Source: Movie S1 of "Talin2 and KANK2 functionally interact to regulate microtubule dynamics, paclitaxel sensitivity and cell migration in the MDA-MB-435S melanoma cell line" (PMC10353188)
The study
The authors use the human melanoma cell line MDA-MB-435S, which attaches to uncoated surfaces mainly through integrin αVβ5. They lower the levels of integrin subunits or of adhesion-linked proteins (talins, KANKs) and test microtubule growth, sensitivity to the drug paclitaxel and cell migration.

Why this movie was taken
It shows the unmodified-integrin reference line, 435S-EB3, with no knockdown or drug indicated; the companion Movie S2 shows a clone with reduced integrin αV. The cells stably express EB3-Dendra2 (green), a fluorescent end-binding protein that binds the growing tips of microtubules. Single panel, one fluorescence channel, live confocal imaging with a 63× oil objective, on a glass-bottom dish 48 h after seeding. According to the methods, images were taken every 13 s for 5 min per cell; the file repeats frames (about 22 distinct). No clock is visible in the frames supplied. Scale bar 10 µm.

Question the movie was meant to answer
How do the EB3-labelled microtubule tips move over time in these cells, and how fast?

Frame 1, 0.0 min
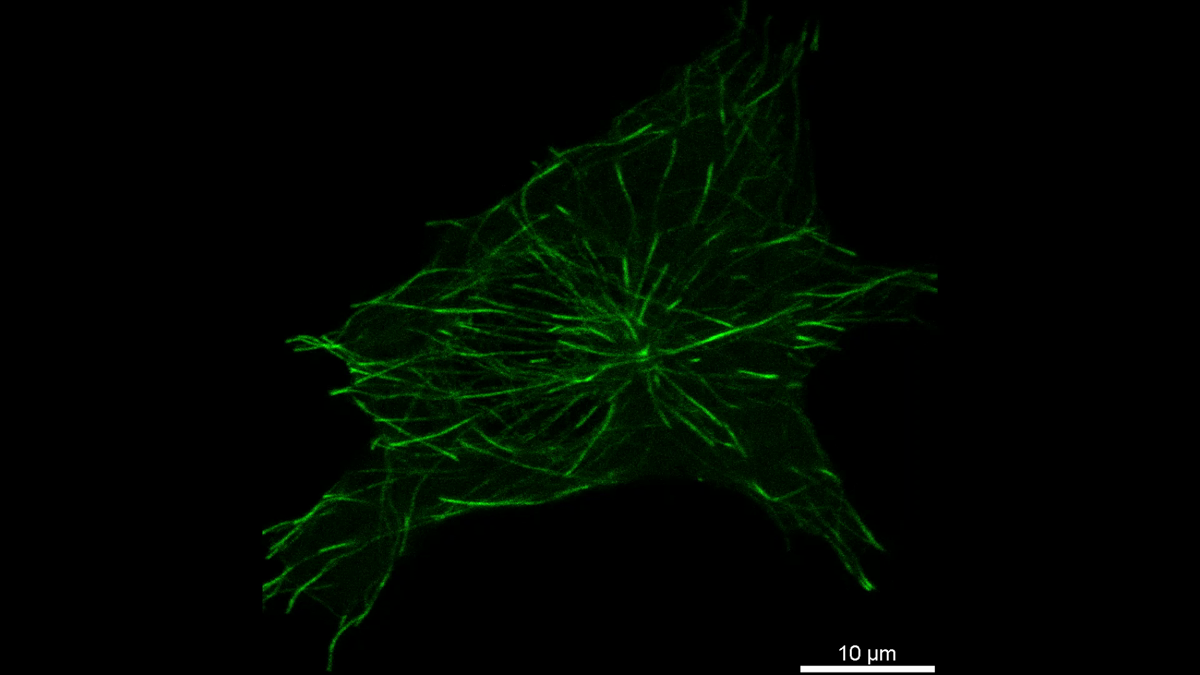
This melanoma cell keeps a radial microtubule array, with many microtubules fanning out from one bright focus near the cell centre, most likely the centrosome, where minus ends are usually anchored. Plus ends grow outward by adding GTP-tubulin. EB3 recognises the nucleotide state of freshly added tubulin and falls off as the lattice matures, so a growing end normally carries a comet that fades behind it, and a shrinking end loses its comet.

EB3-Dendra2 here marks streaks often several micrometres long and also faintly outlines microtubule shafts. That probably reflects abundant EB3 spilling onto older lattice, though fast growth or slow cap maturation could also lengthen comets.

The cell is well spread, with several protrusions. Microtubules run into them and many bright ends lie at or near the cell margin, while others curve along the concave edges between protrusions. In other cells, talin-bound KANK proteins at integrin adhesions recruit cortical complexes that capture and stabilise plus ends. The experiment asks whether αVβ5 adhesions tune growth in this way, and this unperturbed line sets the baseline. Adhesions are unlabelled, so contact with them cannot be judged. One frame shows where EB3-bearing ends are; speed and direction must come from the next frames.

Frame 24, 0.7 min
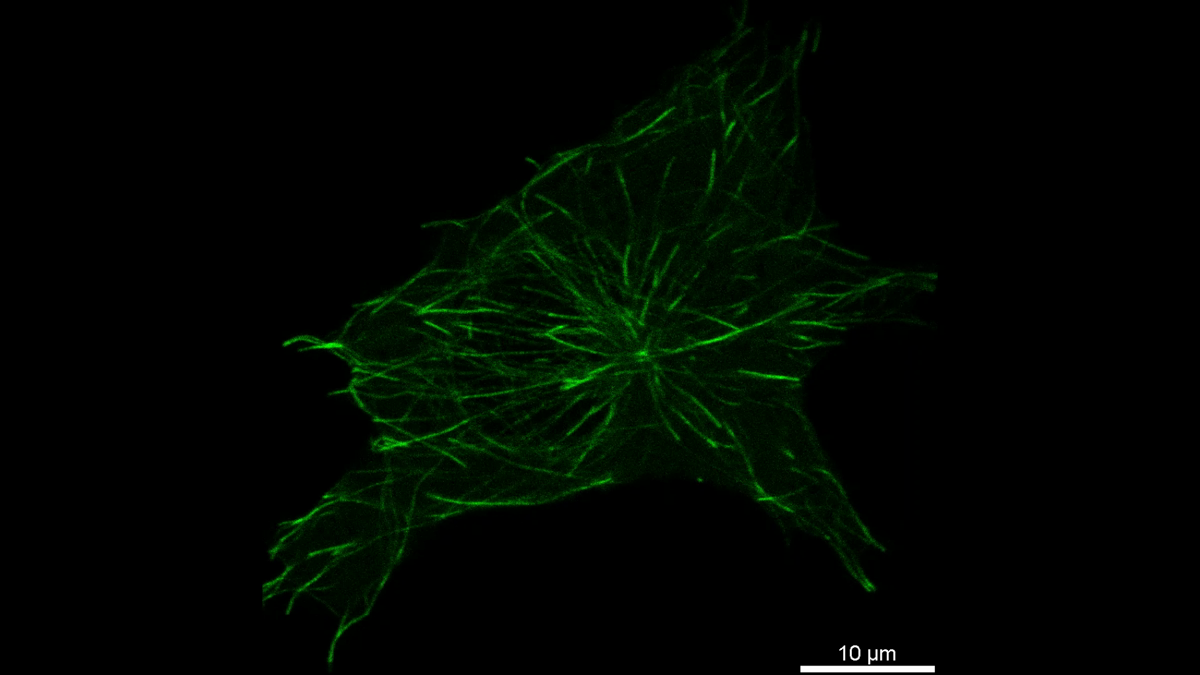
Many plus ends are growing outward, but slowly. Right of the probable centrosome, one EB3-bearing end advances about 1.7 µm toward the concave margin in roughly 40 s, and two along the upper cell edge gain about 1.8 and 2.2 µm. These easily followed ends therefore grow at about 2-3 µm/min. In HT1080 cells, EB3 tracking gave about 14-20 µm/min (PMC8606533), though faster comets could be missed here at 13 s sampling.

This pace weakens my earlier idea that fast growth lengthens the comets. Abundant EB3 on older lattice, or slow cap maturation, fits better.

Growth is uneven. Another end right of the focus reaches the long microtubule lying across its path and then gains only about 0.2 µm in 30 s, perhaps obstructed by it. Above the centre, an end draws back about 1.3 µm along its own line while its EB3 thins, so it is probably shortening. Just left of the centre, one EB3-rich end points back toward the focus and creeps about 0.5 µm inward, so not every plus end faces outward. Ends at the tips of several protrusions barely move yet keep EB3, probably growing slowly or paused against the cortex. The cell outline hardly changes.

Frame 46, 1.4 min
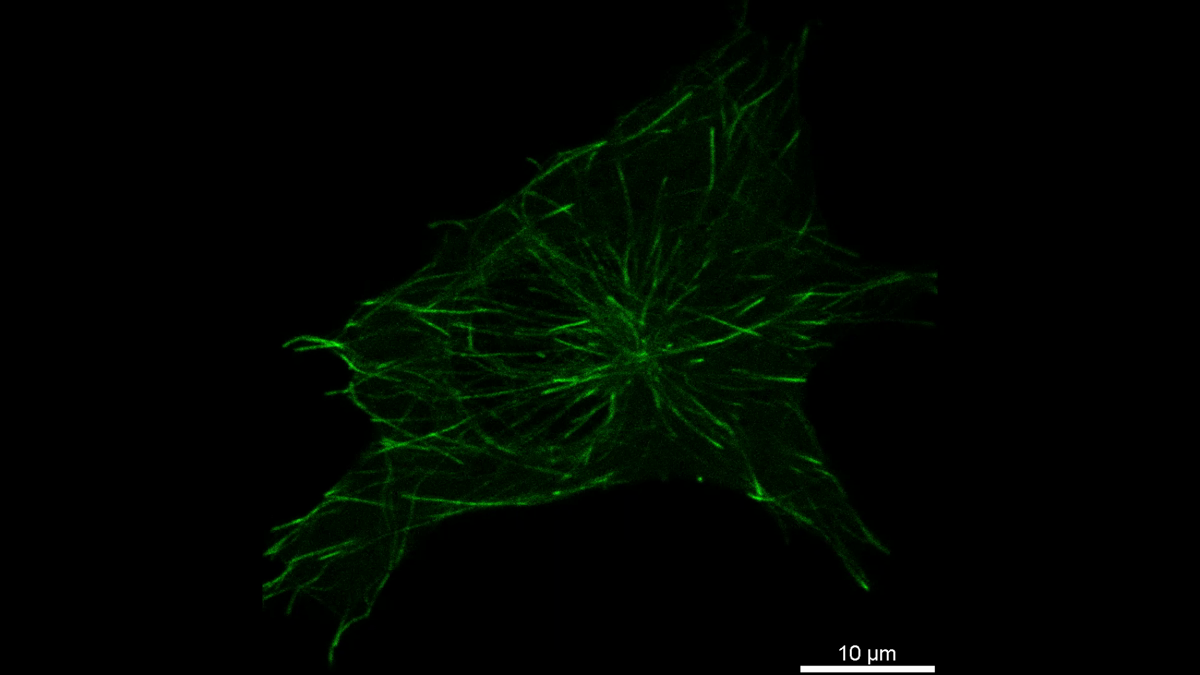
Plus ends keep growing at the same slow pace while other ends shorten, as expected of an array that keeps turning over. The end along the upper edge advances roughly another 1.6 µm in about 40 s. One right of the probable centrosome, held up since about 0.3 min at the long microtubule across its path, passes it after about 1.0 min and grows 1 µm beyond. Another extends about 1.8 µm leftward along the concave lower edge and crosses a microtubule nearly at right angles without stopping, so contact does not always impede growth. The inward-pointing end left of the centre also gains about 1.7 µm toward the focus; its microtubule is probably turned back or not rooted there.

Growth slows where one end meets the concave right margin: it gains only about 0.5 µm yet keeps a bright comet. The cortex probably resists tubulin addition there, though capture by cortical proteins could look similar.

The end shortening above the centre retreats about 1.7 µm more, then stops with a stub of EB3 at its tip. It lost 3 µm in about 1.2 min, near 2.5 µm/min, whereas ends leaving the cortex of myoblasts shrink at about 34 µm/min (PMC1971230). Shrinkage therefore looks slow here too. Near the right-hand protrusion, two more ends draw back and dim, probably shortening. The cell outline still barely moves.

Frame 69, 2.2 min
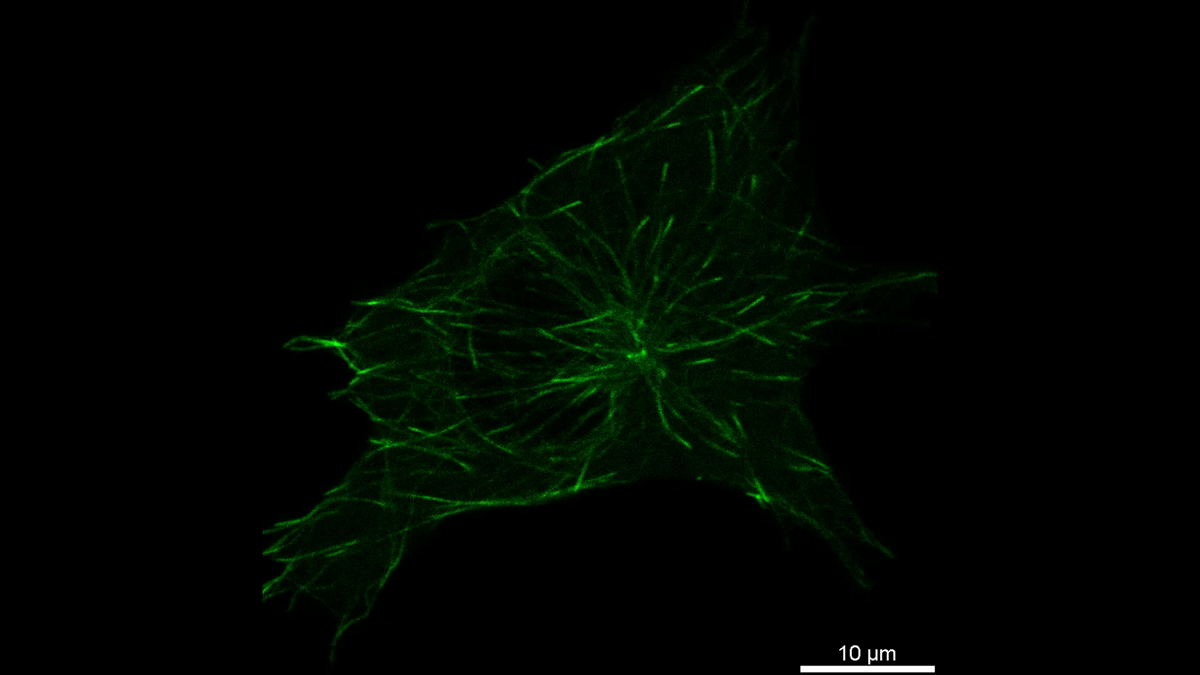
The plus ends keep growing steadily in the cell interior, while some ends already at the cortex now lose their EB3. The clearest runner grows about 2 µm from the central array toward the concave lower edge, arriving among the microtubules there in about 45 s (near 2.7 µm/min). Ends below the centre gain about 1.5 µm, the inward-growing end about 1.8 µm, and the upper-edge end slows to about 1 µm. Above the centre, the end that shortened has been rescued: EB3 brightens on its stub and it regrows about 1.2 µm along the same line.

The end pressed against the concave right margin, still bright at 1.4 min, has dimmed and drawn back roughly 0.5 µm. That is much slower than the shortening seen above the centre, so it is probably pausing near the cortex with little tubulin addition rather than depolymerising. The tip in the lower-right protrusion also loses EB3 but hardly retracts, again suggesting a pause; both losses exceed the general bleaching.

Two spots about 1 µm apart now stand out at the array's focus, perhaps paired centrioles or new short microtubules. In the narrow left protrusion, the tips of two neighbouring microtubules now nearly meet at the membrane.

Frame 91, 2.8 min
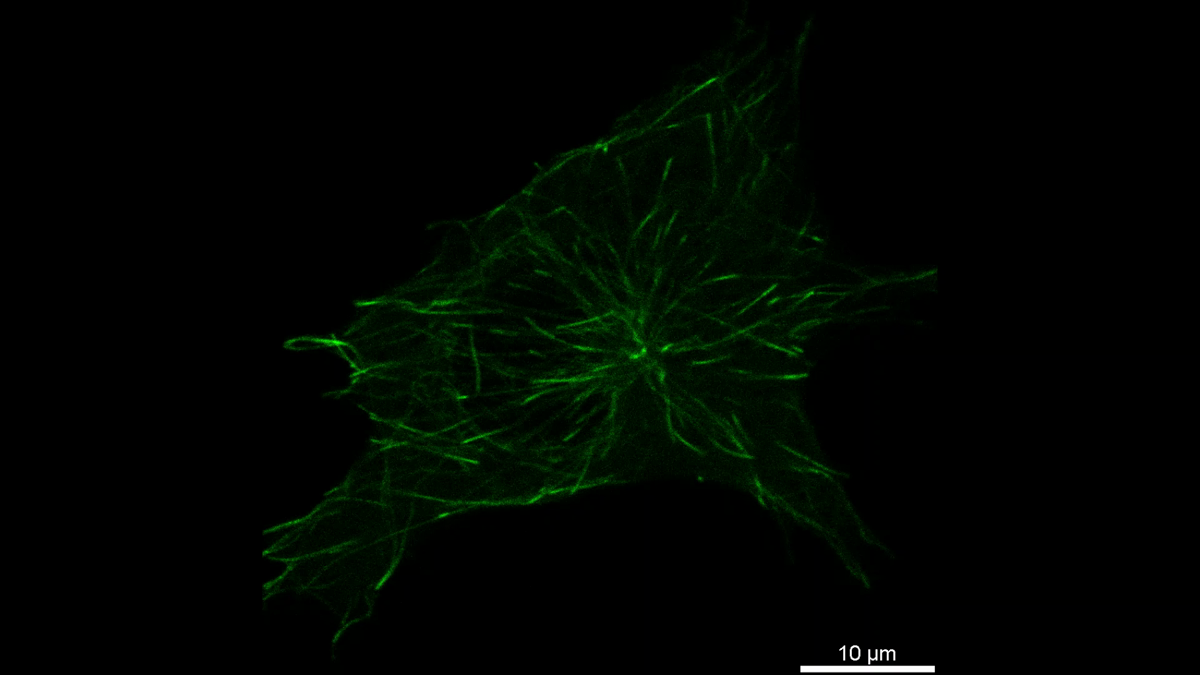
Plus ends keep their slow growth while individual microtubules switch state independently. Interior ends add 1-1.4 µm in about 40 s. The end that was held up earlier at the crossing now runs nearly 2 µm toward the right margin and almost reaches it, so roughly 1.5-3 µm/min still holds.

An EB3-rich end above and left of the centre dims and draws back about 1.2 µm. As EB3 fades while the end moves back, cap loss is likelier than a focus shift; at under 2 µm/min, this shortening is again slow. The fast runner that reached the concave lower edge gains a little more, then stalls there and dims.

The end at the concave right margin does the reverse, regaining a bright comet and advancing about 0.6 µm. It stayed near the cortex through its dim phase and then resumed growth, perhaps through local stabilising proteins, though spontaneous recapping would look the same.

The paired spots at the focus stay in place, as centrioles would. However, the second spot was only a dim streak until it brightened at about 1.9 min, so short, nearly stationary microtubule ends remain as likely.

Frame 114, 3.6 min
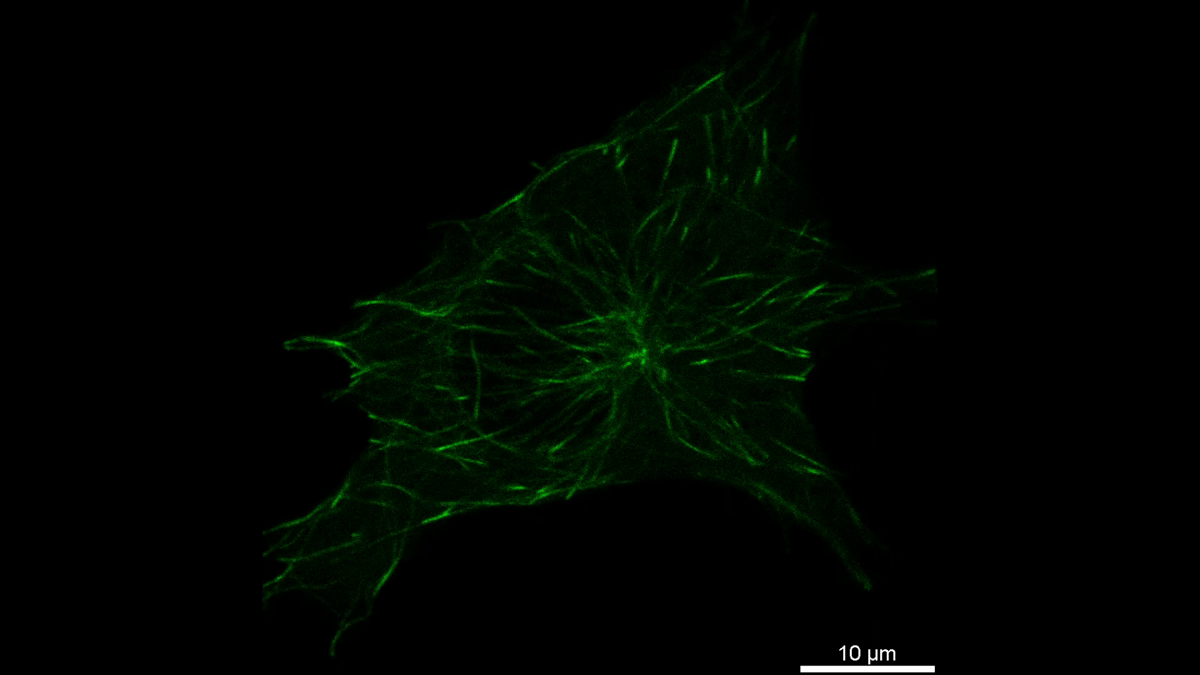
Plus ends keep extending at about 2-3 µm/min, and some growth now clearly runs across the radial array. Left of the centre, a microtubule lying at right angles to the radial ones lengthens steadily by about 2 µm in roughly 45 s. It may have been deflected, or may not be rooted at the centrosome. A nearby end growing toward the lower-left protrusion gains a similar distance, while the long upper-edge end slows to about 0.6 µm. In the upper protrusion, one end advances steadily by about 2.2 µm toward the tip. Above the centre, the rescued end regrows about 1.5 µm and regains the position it held at the start.

At the concave right margin, a fainter extension about 1 µm long now turns and follows the edge, while the brightest EB3 stays at the bend instead of moving to the new tip. The cortex may be redirecting growth, but a second microtubule meeting the first fits at least as well. Just above it, the end that ran out from the interior has reached the margin and stops there with its EB3 intact.

Just left of the centre, ends lose EB3 with little retreat, suggesting pausing. The paired central spots have become a less distinct cluster of short streaks, which suits short microtubule ends better than centrioles.

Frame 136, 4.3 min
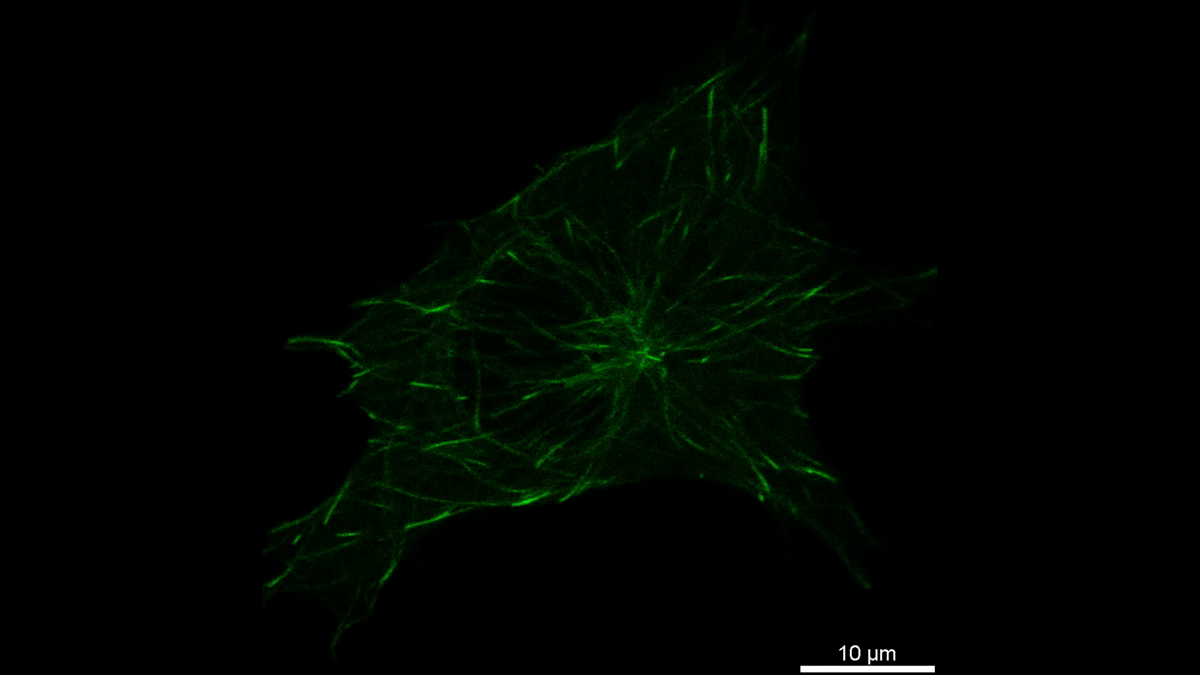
Microtubules in the upper protrusion are growing toward its tip: two parallel ends advance about 1.6 and 2.1 µm in roughly 45 s. One continues its steady run; the other restarts, with a brighter comet, after stalling for about 50 s where another microtubule lies across its path. The same 2-3 µm/min holds left of the centre, where a short comet runs about 1.9 µm leftward.

The microtubule lying across the radial array gains less than 1 µm, then stalls where it meets oblique microtubules. A physical obstacle is plausible, since two other ends have now paused at such crossings. However, this microtubule and the one along the concave lower edge crossed neighbours without stopping, so contact alone does not decide it and a spontaneous pause remains possible. The long upper-edge end loses much of its EB3 with little retreat, suggesting a pause rather than shortening.

At the concave right margin, the extension along the edge seems to reach its neighbour's tip, while EB3 at the bend fades, so two overlapping microtubules remain possible. That neighbour, stalled at the margin since about 3.1 min, keeps a bright comet, as a slowly growing or captured end would. A short EB3 streak now extends rightward from the focus, favouring short microtubules over centrioles.

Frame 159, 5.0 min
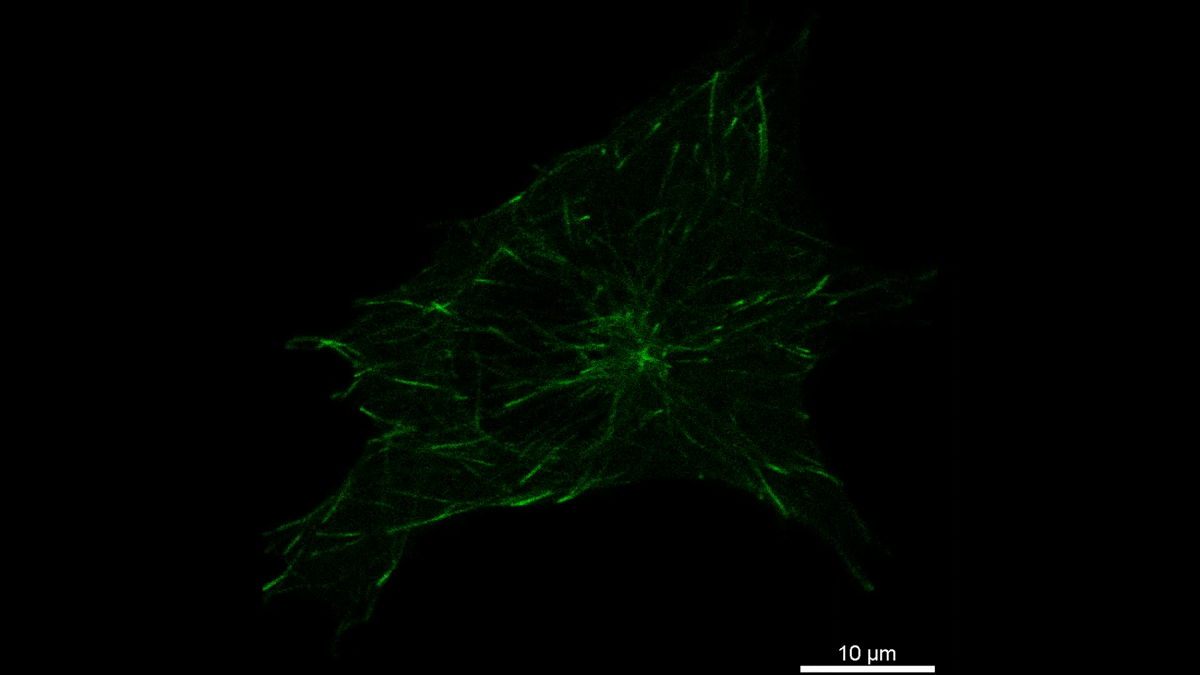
Plus ends continue to grow in most protrusions to the end of the recording, at the same slow pace. Near the base of the lower-right protrusion, an EB3-rich end advances about 2 µm in roughly 30 s, then slows as it comes up to the concave edge. In the upper protrusion, the two parallel ends gain about 1.1 and 1.6 µm; the first slows as it reaches the oblique microtubule along the upper edge. Several ends running into the lower-left protrusion add about 1-1.6 µm. In the narrow left protrusion, by contrast, the tips stay put. The baseline for easily followed ends therefore stays near 2-3 µm/min.

Turnover continues too: the end at the bend in the upper edge loses EB3 and draws back about 1 µm, probably shortening. By now EB3-Dendra2 has bleached to little more than half its starting brightness and the last image is noisier, so weaker losses are unreliable.

The rightward streak at the focus fades after advancing under 0.5 µm, so it says little about short microtubules versus centrioles. A short comet that appeared below the focus at about 4.5 min lies obliquely to the radial array and moves only about 0.5 µm, so it may be non-centrosomal or have entered focus.

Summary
This spread melanoma cell keeps a radial microtubule array that renews itself end by end while the cell outline barely moves. Plus ends normally grow by adding GTP-tubulin, and EB3 binds the young lattice there. From 0.0 to 1.4 min, EB3-bearing ends extend through the interior and along the upper edge. One reaches the concave right margin, stalls and dims by 2.2 min, and resumes growth by 2.8 min; a fainter extension then follows the edge by 3.6 min. A second end pauses about 40 s at a crossing microtubule, grows on from 1.0 min, reaches the same margin near 3.1 min and stays there with its EB3.

Neighbouring microtubules switch independently. Above the centre, one end shortens 3 µm by 1.2 min, is rescued, and regains its starting position by 3.6 min; at 2.8 min another, above and left of the centre, shortens. Left of the centre, one end grows inward toward the focus until about 2.4 min. A microtubule lying across the array lengthens between 1.4 and 3.6 min, then nearly stops by 4.3 min. From 3.6 to 5.0 min, two microtubules grow toward the tip of the upper protrusion. Growth thus continues throughout and often slows near the cortex or at crossings. Adhesions are unlabelled, so αVβ5's role cannot be read here.

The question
Partly answered. Most followed ends move outward from the centre in nearly straight paths, slow or bend near edges, and pause or shorten individually; at least one grows inward. Easily followed ends usually advance at 2-3 µm/min, with a wider range of about 1-3. The upper-edge end moves about 2.7 µm/min from 0.0 to 1.4 min, then roughly 1.6 by 2.8 min. The microtubule across the array grows at about 2.4 µm/min from 1.4 to 3.6 min, and an upper-protrusion end at about 2.2 from 3.6 to 5.0 min. The inward end averages about 1.9 over its 2.4 min run.

These are measurements of a few ends in one cell. The file's timing implies about 14 s between images; at the stated 13 s, rates would be about 10% higher. Newly brightened EB3 patches rarely exceed 1.4 µm between images, so few ends can approach 6 µm/min, although out-of-focus comets could still be missed. This is not a population mean.

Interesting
1. EB3 streaks span several micrometres although growth is slow. At 2-3 µm/min, a 3 µm streak implies EB3 stays for about a minute, against a decoration time near 2 s in HT1080 cells (PMC8606533). Overexpressed EB3 binding older lattice is likely; altered growth is possible. The length is clear, the cause uncertain. Test with endogenously tagged EB1 or EB3 at low levels, imaged every 1 s.

2. Above the centre, an end seen at 0.0 min retreats 3 µm by 1.2 min at about 2.5 µm/min, then regrows along the same line to its original position by 3.6 min. A stub of EB3 persists at the turning point and brightens there, so rescue is likelier than a second microtubule using the same track. Confidence is moderate. The retreat is also slow: ends leaving the cortex of myoblasts shrink at about 34 µm/min (PMC1971230). Test with labelled tubulin plus EB3.

3. One microtubule grows at right angles to the array. Early on it passes straight across a radial microtubule, so the apparent bend at 1.4 and 2.8 min is more likely a crossing whose older part has lost EB3. It probably lacks a root at the centrosome, though deflection further back is possible. The direction is clear, the origin unknown. Test with a centrosome marker, labelled actin or intermediate filaments, and regrowth after nocodazole washout.

